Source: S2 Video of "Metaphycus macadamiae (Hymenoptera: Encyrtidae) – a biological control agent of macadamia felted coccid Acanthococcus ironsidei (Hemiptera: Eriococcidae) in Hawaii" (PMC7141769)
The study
The authors describe and name a tiny parasitoid wasp (females under 0.8 mm long) collected in New South Wales, Australia, from macadamia leaves infested with macadamia felted coccid, Acanthococcus ironsidei, a sap-feeding scale insect pest. A colony was reared on infested seedlings in a containment facility in Honolulu. The description uses morphology and two DNA sequences. Adult female coccids are immobile and enclose their bodies in felted sacs.

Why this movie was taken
The paper gives no caption and does not discuss the video; presumably it shows the living wasp with its host. It is one close-up colour view with no fluorescent markers or labels. A wasp is seen with a yellow oval body among whitish material; that these are M. macadamiae and a coccid is inferred from the paper. The sex of the wasp, the stage of the coccid and the place of filming are not stated. Frame interval, duration and scale are not given; many frames are duplicates.

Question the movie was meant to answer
Not stated; probably, how does the wasp behave on and around the yellow body, and does that body change?

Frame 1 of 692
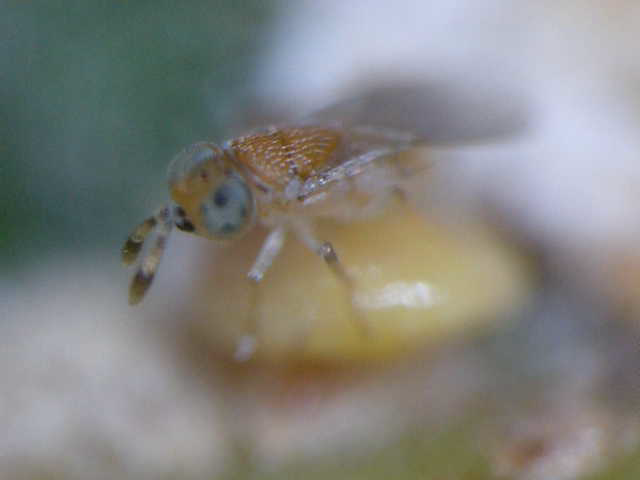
A tiny parasitic wasp, presumably Metaphycus macadamiae, is standing astride or against a plump yellow insect that is probably its host, the felted coccid. The coccid lives by drawing plant sap through its mouthparts, and an adult female cannot walk away; her main shelter is the felted sac she secretes. Here the glossy yellow surface is largely bare, so this may be a stage before the sac closes, or an individual whose sac has been opened. The whitish material around it is probably coccid wax or felt.

In other Metaphycus, females examine a scale with their antennae, whose clubs carry touch and chemical receptors, then drill in with the ovipositor to lay eggs; the larvae consume the host from within. Females of many species also feed on fluid from the puncture. The movie can show whether this wasp does any of that, and whether the host reacts.

At present the wasp is braced on its legs, wings folded back, with its abdomen over or close to the yellow body. The banded antennae hang forward and down, beyond the host rather than clearly touching it. The abdomen's tip is blurred and no ovipositor is visible, so egg laying is possible but unproven. The yellow body looks full, with no visible wound.

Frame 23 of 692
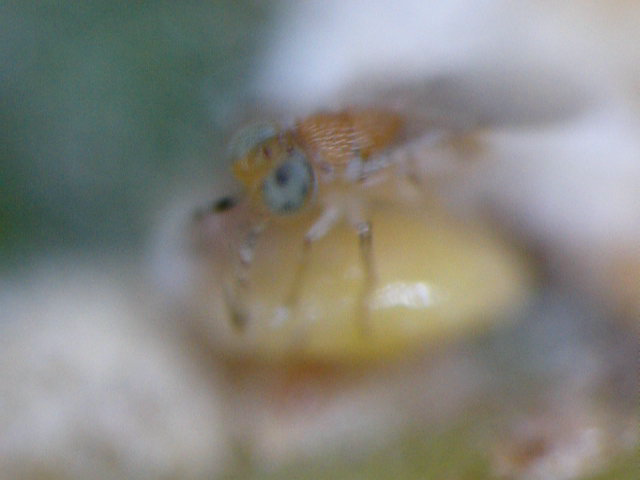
The wasp switches from standing still to what looks like examining the host: it parts its antennae and brings them to the yellow body while backing along it. After holding nearly still at first, it stretches one antenna forward and bends the other down at its elbow. As the wasp retreats, the lowered club passes over the near end of the host, and the second antenna swings down briefly before lifting again. Both visible feet keep their places while the body starts to slide back over them; then the foreleg is set farther back while the middle-leg foot stays put, so the wasp itself is moving and has a grip on the host.

In related encyrtids, such skimming and drumming lets receptors on the clubs assess a host before drilling, as described in the scale parasitoid Microterys flavus (PMC12376389); elsewhere it can also reveal earlier parasitism. That is probably happening here, although actual contact is hard to confirm at this focus. Backing up could also bring the abdomen's tip toward the host's edge for egg laying, but no ovipositor is visible. The host shows no clear flinch, wound or loss of volume.

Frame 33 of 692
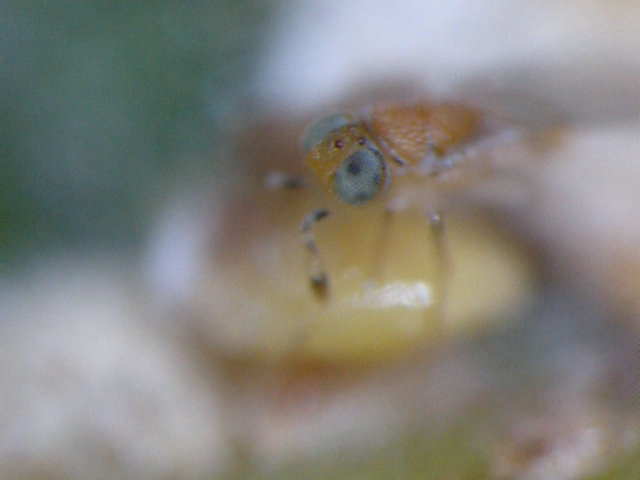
The wasp keeps backing along the host while holding one antenna low over it, so its examination now moves from the near end toward the middle of the body. The thorax and head retreat fairly steadily, but the legs work in steps: one visible leg is set farther back first, and the other is drawn back later. Such staggered stepping would keep enough feet planted to grip the smooth cuticle.

The lowered club travels back with the head, then lifts slightly as the antenna bends more sharply. A sweep like this could sample a strip of the host's surface, and the sense of its length may come partly from the walk itself, as is known in some other parasitoids. The head also tilts, exposing the ocelli, perhaps as the wasp adjusts its aim.

Backing brings the abdomen toward the host's far end and the adjacent whitish material, but no ovipositor or drilling posture is evident. The host remains plump and still.

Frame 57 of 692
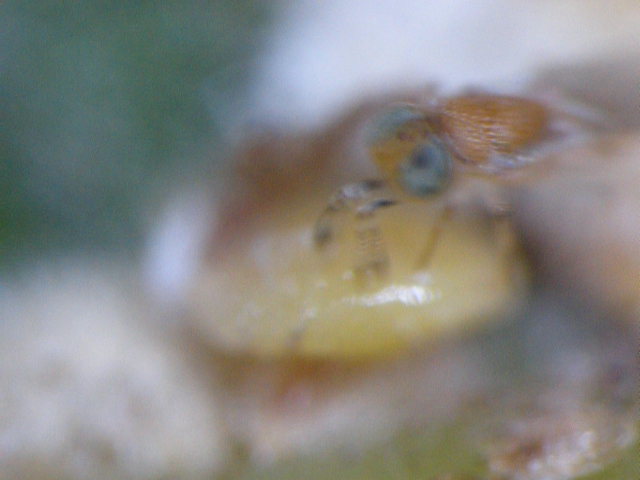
The wasp stops retreating and settles near the host's far end, where it shifts from sweeping with one antenna to working with both. It backs a little farther at first, with a hind-placed leg swinging out beyond the host's edge, then comes slightly forward and holds its head and thorax nearly in place. That leg is now set down by the host's far end, probably giving a firmer stance.

Both antennae now bend down over the middle of the host. One club is smeared into repeated bands while the body barely moves, so that antenna is moving fast, as in drumming. In other encyrtids, repeated tapping at one spot gives the club's touch and taste receptors many quick samples, and often comes before the wasp accepts or rejects a host. That fits here, but contact is still not certain.

The abdomen lies over the whitish material, with no ovipositor visible. The host neither flinches nor shrinks; its surface specks look sharper only because focus shifted.

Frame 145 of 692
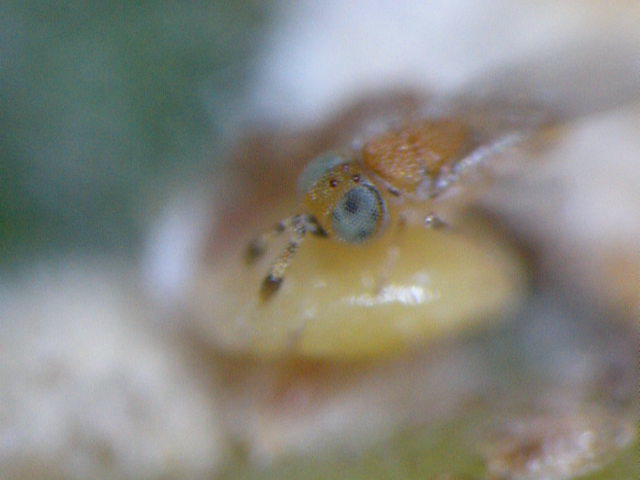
The wasp reverses its retreat and then goes quiet, replacing fast drumming with a braced pause. Early in the interval it walks forward and down, bringing its head closer to the host's upper surface; after that its thorax barely moves until a slight advance at the end. One leg stays planted on the host while another stays bent beyond it, by the whitish material, so the stance is steady.

Both antennae stay bent together over the host's nearer half, with their clubs sharp rather than smeared. They shift only a little, so sampling has probably slowed to light touching or simple holding.

The posture argues against drilling. In the encyrtid Microterys flavus, a female about to drill a scale raises her thorax on stretched forelegs and bends the abdomen down and forward beneath it (PMC12376389). Here the head is low, and the side of the abdomen, marked by its long bristles, runs straight back and up under the wings, clear of the host's far end; no ovipositor bridges the gap. The abdomen's tip and the mouthparts are not clearly seen, so a rest or feeding from the surface could look the same. The host remains full and motionless.

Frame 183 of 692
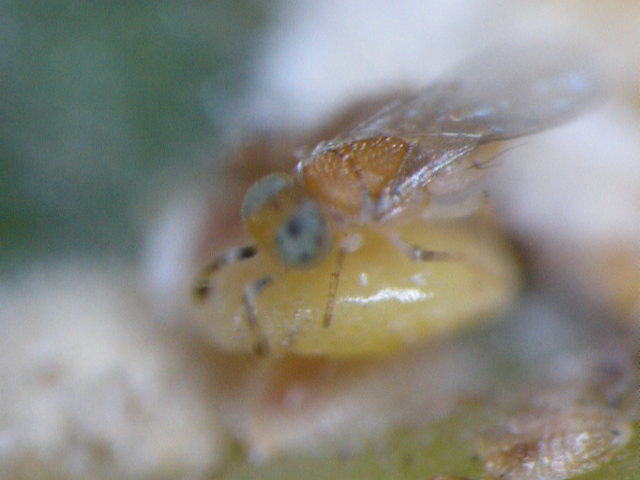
The wasp ends its pause and returns to searching, walking forward along the host with its antennae working again. It stays nearly still at first. Then one club smears in a quick stroke and the antennae part, one reaching ahead while the other bends down toward the host's flank. The head and thorax follow, fastest at the end, and the feet visible on the host hold their grip or reset as the body passes over them.

This free advance makes sustained drilling during the pause less likely, since an inserted ovipositor would tether the abdomen, though a brief probe cannot be excluded. As the wasp moves, its side comes into focus: long bristles stand out below the wings, probably the cercal bristles that encyrtids carry well forward on the abdomen and use as touch sensors. The pale part beneath could be abdomen or hind leg, and no ovipositor shaft reaches the host. The host remains plump, with no visible leak or flinch.

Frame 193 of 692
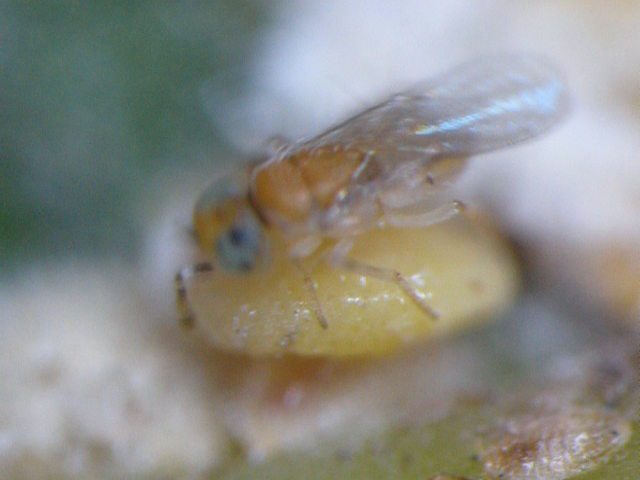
The wasp carries its search forward to the host's near end, with its antennae leading. After a brief near-standstill it swings a raised leg down and plants it on the host, then walks steadily while that foot and the one in front hold their places. Anchoring feet as the body passes over them gives grip on the smooth cuticle. The clubs first reach past the end of the host, then one bends down at its margin; the wasp is probably checking the host's edge, or looking for a way off it.

The turning body settles an earlier doubt: the pale curved part below the abdomen is a hind leg, probably its femur ending at a dark knee. The abdomen sits above it, lifted clear of the host, so the wasp is not drilling now.

The departing leg leaves a small brown spot clear on the host's far end. This could be a natural mark or an old puncture, but no fluid leaks from it, and the host stays plump and still.

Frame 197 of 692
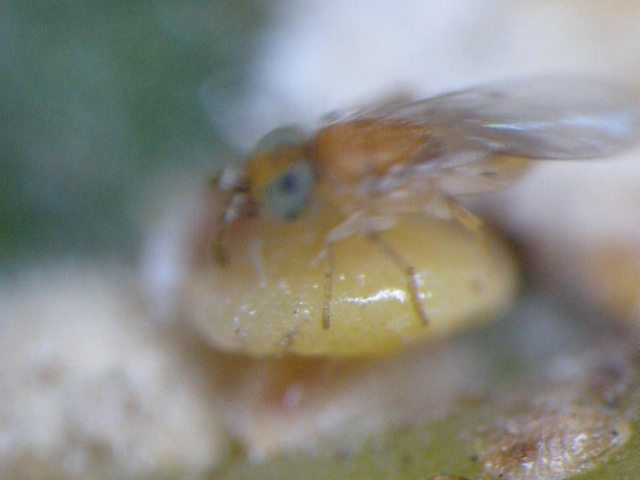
The wasp reaches the host's near end and abruptly reverses, backing about one head-length along the coccid instead of stepping off. That favours checking the edge over leaving. The two sharpest feet on the host barely move while the thorax and head slide back and up over them, so the wasp probably pushes itself backward on legs already gripping the cuticle. The hind leg that was folded beneath the abdomen is now extended down toward the host's far end, likely bracing the new stance.

The antennae draw in close to the face, with one club still hanging toward the host, so surface sampling has probably narrowed rather than stopped.

Backing carries the abdomen out past the host's far end, where an ovipositing female might next bend its tip down. Instead the abdomen stays straight and clear of the host, with no ovipositor extended, so this may be only repositioning. The host itself stays plump and still.

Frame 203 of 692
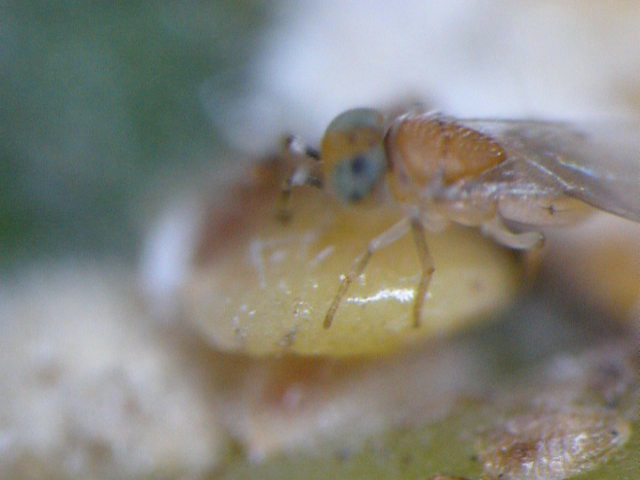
The wasp keeps backing until its hind end overhangs the coccid's far end, then slows and tips its body, front up and rear down. The retreat is quickest at first. The two visible feet on the host stay planted while those legs change angle, so the body is being moved over fixed footholds. The hind leg is reset beyond the host's edge with its knee bent, probably to support the lowered rear.

One antenna reaches down over the host and then draws back with the head, so sampling probably continues.

This posture puts the abdomen nearer the host's margin, a possible step toward probing. But the abdomen is still in line with the thorax, not curled under, and no ovipositor is visible, so the wasp may only be repositioning. Sharper focus shows bristles radiating from a dark point partway along the abdomen's side, strengthening the earlier reading of forward-set cerci, which sense touch. The host remains plump and still.

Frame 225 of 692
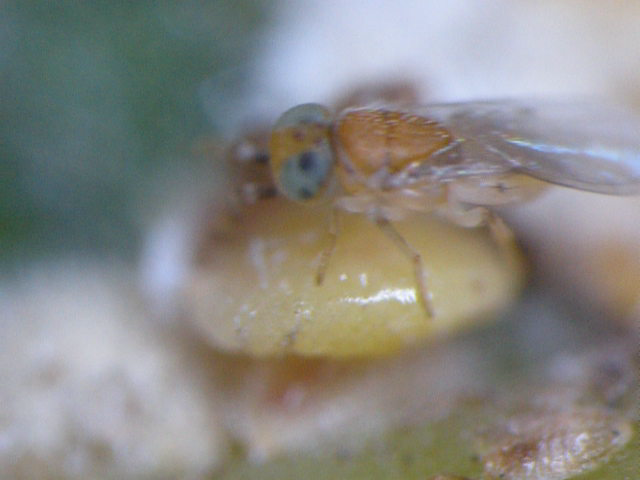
The wasp abandons its rear-down stance without probing and goes back to searching toward the host's near end. It first backs a little farther, pulling one foreleg in, and pauses. One club then stretches down over the host, and the head and thorax follow forward, quickest midway and slowing at the end. A middle-leg foot holds the same spot throughout while the foreleg steps ahead. The hind leg beyond the host's edge is drawn in, then comes down against its far end, probably for push and grip.

The body levels and the abdomen stays straight, with no ovipositor visible, so the tilt was more likely repositioning than the start of drilling.

Blurred brown material behind the host, partly in view in earlier passes too, jumps upward early in the interval while the wasp's visible body is nearly still, and then stays put. The wasp's far-side legs are hidden and may stand on it, so they could have pushed or released something loose, such as felt or an old skin; a small live insect is possible but nothing else shows one. The host remains plump and still.

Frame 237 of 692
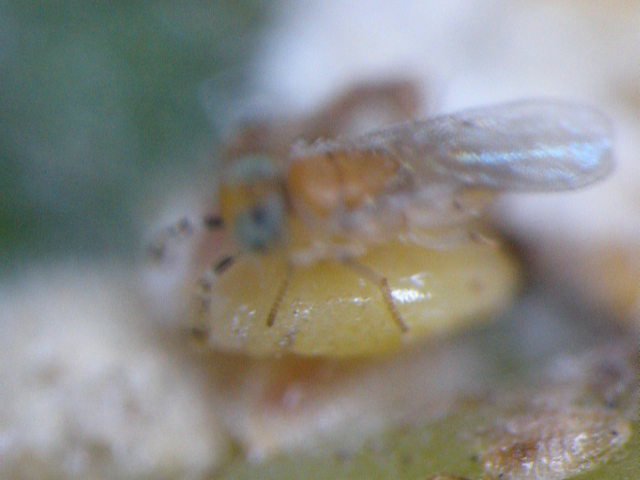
The wasp carries its examination back to the host's near end, sampling ahead of each advance. Its antennae first part, one reaching past the end while the other bends down over it. Both then draw in and curl over the host before spreading again, one toward the whitish material and one down the coccid's margin. Such repeated reaching probably compares host surface with what lies beyond, though contact remains uncertain.

A middle leg steps forward early and then holds its place. The foreleg stays planted until the end, then steps ahead as the body makes its quickest advance. The hind leg remains at the host's far end, probably pushing and steadying.

The abdomen comes lower over the host but stays straight, with no ovipositor visible, so this looks like walking, not drilling.

As the wasp uncovers the brown body behind it, an arched, motionless outline appears. A fixed structure, such as a torn sac or dead coccid, is now as plausible as a second insect. The host stays plump and still.

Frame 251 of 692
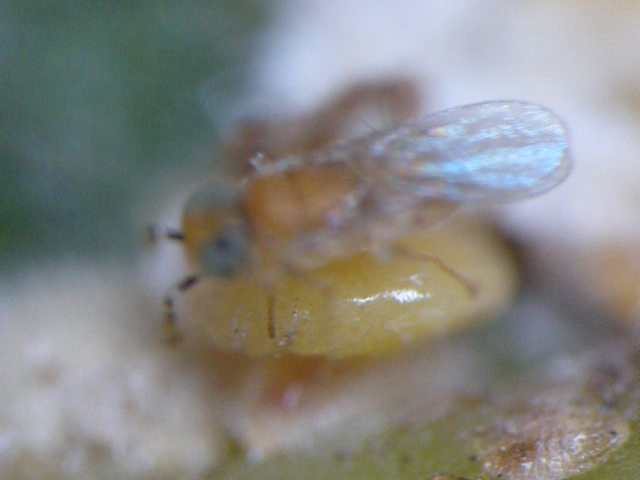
The wasp makes another short back-and-forth pass over the host, ending with its head farther out over the near end than before. It first retreats by half a head-length or more with both antennae curled down over the coccid, then advances as the antennae open, one reaching beyond the end and the other down past its margin. Revisiting this edge suggests continued checking, perhaps because the host's outline or the whitish material beyond carries useful cues; simple indecision about leaving could look the same.

The legs step in both directions. The foreleg steps back and then returns almost to its old foothold, while the middle leg lifts and swings out during the retreat, is set down again close by, and lifts forward at the end. A hind foot then lands on the host's far end, hiding the brown spot, and probably helps push.

During the retreat a thin, dark curved line shows between abdomen and host. It meets the folded hind leg, so it is probably leg rather than ovipositor, and the wasp's free advance argues against sustained drilling. The host stays plump and still.

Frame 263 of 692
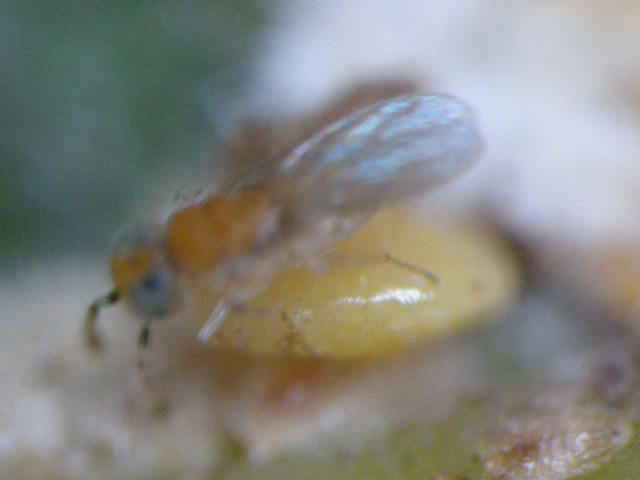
The wasp now pushes farther past the host's near end than at any earlier visit, and its search shifts from the coccid to the whitish material beyond. At first it holds its place, with one antenna reaching ahead and the other bent over the host's margin. It then advances, pauses while both clubs smear in rapid strokes, and stretches one antenna far down beyond the edge before the head and thorax tip down after it in the quickest move. Sampling ahead of each step probably tests whether the new surface offers footing or host cues, though leaving the host would look the same.

The hind foot makes one step forward early and then stays planted, probably bracing the body as it leans out. The pale streak beneath the head at the end is probably a foreleg swinging forward.

The abdomen stays straight, with no ovipositor visible. As the hind foot leaves, the brown spot reappears unchanged, with no visible leak, and the host remains plump and still.

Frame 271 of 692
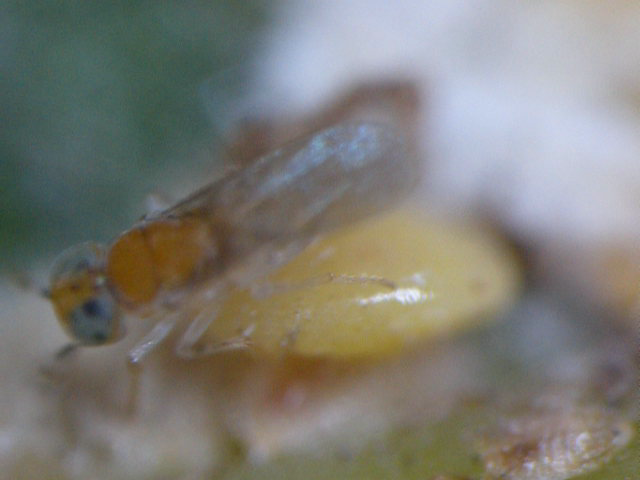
The wasp is now walking off the host's near end, so departure, or at least transfer to the whitish material, looks more likely than another edge check. Its head and thorax advance throughout without turning back. The lowered antenna first smears in quick strokes, then stretches far down ahead of the body, probably sampling the next footing, before shortening again as the head moves over that spot.

The pale streak beneath the head proves to be a leg. Late in the interval it separates from a second bent leg and swings forward, its lower part hanging past the coccid toward the whitish material; its foot is too blurred to confirm contact. The second leg still reaches back onto the host, and the hind foot has moved up behind, so the rear probably still grips and pushes.

No ovipositor or probing posture is visible. The newly exposed brown structure stays fixed and angular, further favouring debris or a torn sac over a live insect. The host stays plump and still.

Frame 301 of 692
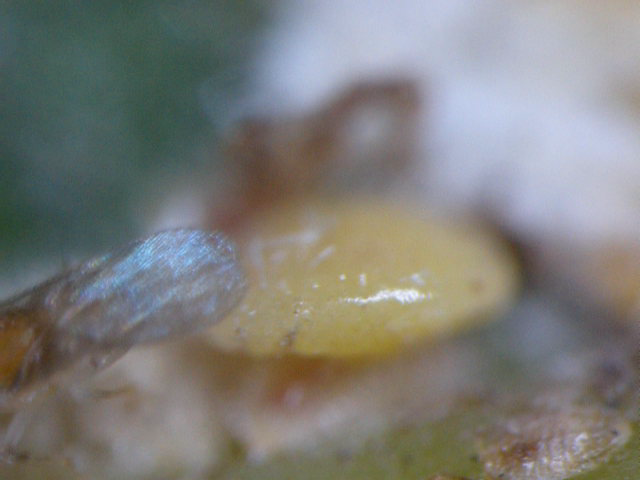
The wasp leaves the coccid on foot, settling the earlier question of departure versus another edge check. Its thorax advances without a reversal, fastest early and then more slowly, until the head and most of the thorax are out of view. Encyrtids can jump with powerful middle legs, but this one walks with its wings folded. Legs reach down to the whitish material first, while a hind leg stays behind, stretching back to the host's near margin before being drawn away. Keeping this rear hold probably steadies the body during the crossing.

By the end only the wingtips overlap the host. The exposed host is plump and still, its brown spot unchanged, with no leak or visible fresh wound, so no egg laying or host feeding is shown, though a tiny puncture could escape notice. The pale flecks on it are probably wax. A dark mark on its lower flank persists after the legs leave, so it belongs to the surface or stuck debris.

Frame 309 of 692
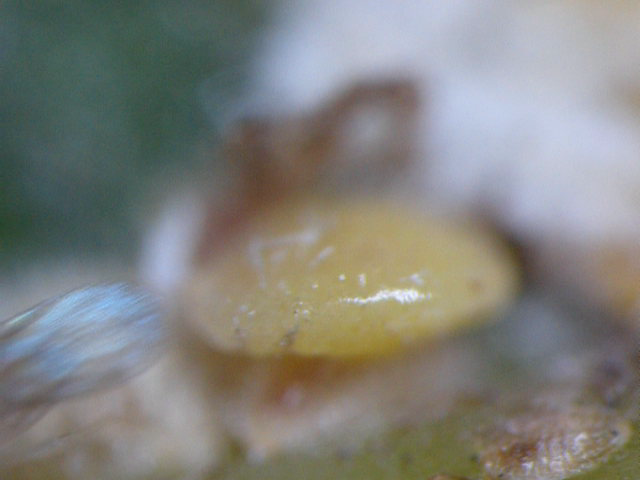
The wasp breaks its last overlap with the coccid and continues away across the whitish material, so its visit to this host has ended, at least for now. It moves slowly at first, then much faster, its wings smearing as they slide away and downward from the host. The wings stay folded, so it is probably still walking; a short hop at the end is harder to rule out with most of the body out of view. A thin leg segment trails below the wings, stretched over the whitish material during the slower phase, and probably provides support and push there.

The wings' departure uncovers the host's near margin, the edge the wasp checked repeatedly. It is smoothly rounded, with no visible puncture or leaking fluid, though that end is out of focus. The coccid stays plump and still, and its brown spot and flank mark are unchanged. The wasp may have rejected it, but an earlier hidden probe remains possible.

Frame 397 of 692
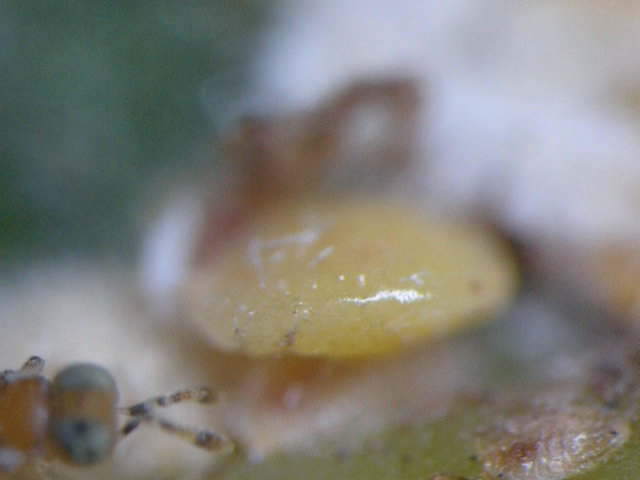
The wasp appears to turn round just out of view and face the coccid again, so it has not abandoned the patch. Its folded wings first hold still beside the host, then swing up and away while one leg stays stretched over the whitish material, as they would if the body pivoted. Within a few frames of the last trace of that leg, a dark leg joint and then a head come in low on the same side, now pointing at the host's near end. Such quick succession makes a turn by the same wasp much likelier than the arrival of a second, though the turn itself is hidden.

The head edges forward and sideways, then nearly stops short of the coccid. While the body slows, the antennae keep working: they reach low ahead, spread apart, smear briefly in a quick stroke, then extend forward again. Near-stillness with active antennae suggests sampling of the substrate or of host odour, though simply pausing is possible. The clubs do not reach the coccid. The large compound eyes now face us on either side of the head; vision may help guide the approach, but this is not tested here.

The coccid stays plump and still, with no delayed leak or collapse after the earlier visit.

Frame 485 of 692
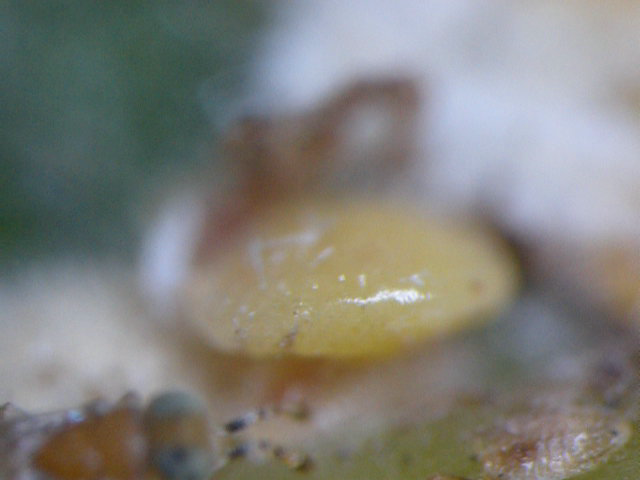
The wasp comes back within antennal reach of the coccid but does not climb on, and then turns off along the surface beside it. It first creeps forward with its antennae low. It then draws back and swings its head toward the host's near end, spreading the antennae until one reaches toward the white waxy flake there and the other toward the coccid's margin. Contact is not certain, but this is the closest approach since it left.

In the largest shift, it then moves away from that margin and forward, ending with both antennae pointing past the host's lower side, low over the plant. A brief check followed by bypassing fits a parasitoid that recognises a host it has already examined, as some species do from chemical traces. A chance turn during local searching fits equally well.

A flattened, ribbed body, perhaps another scale or its husk, lies farther along, but nothing yet shows it is the goal. The coccid stays plump and still.

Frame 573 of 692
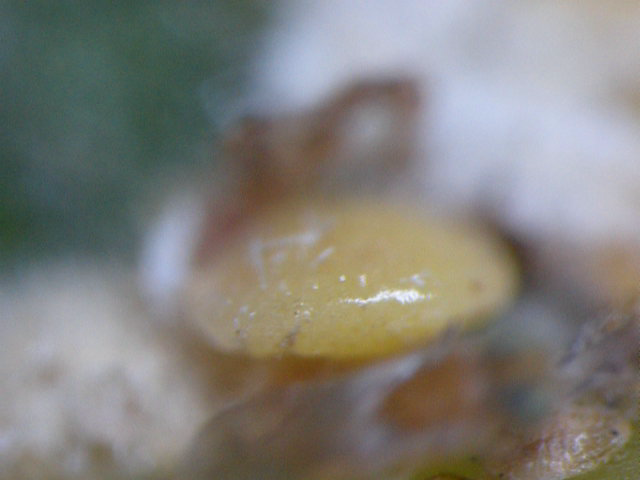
The wasp samples the coccid's lower margin once more, then walks the length of its flank without climbing on. At first its head barely advances while one antenna swings up until the club overlaps the host's edge near the dark flank mark and the other stays low ahead. This is probably a touch, although depth hides actual contact. The antennae then return forward, the lower one smearing in a quick stroke, and the body moves off, speeding up until the head is beside the host's far end.

A brief check and an accelerating departure strengthen the idea of bypassing. Recognition of an already examined host, low interest, or simple transit could each explain it.

The wasp heads between the coccid and the ribbed body. Late in the interval one antenna stretches out along the ribbed body's upper edge and the head slows for a moment, so that body may get a quick check too, but the wasp does not stop at it. The wings stay folded and no probing posture is visible. The coccid remains plump and still, with its marks unchanged.

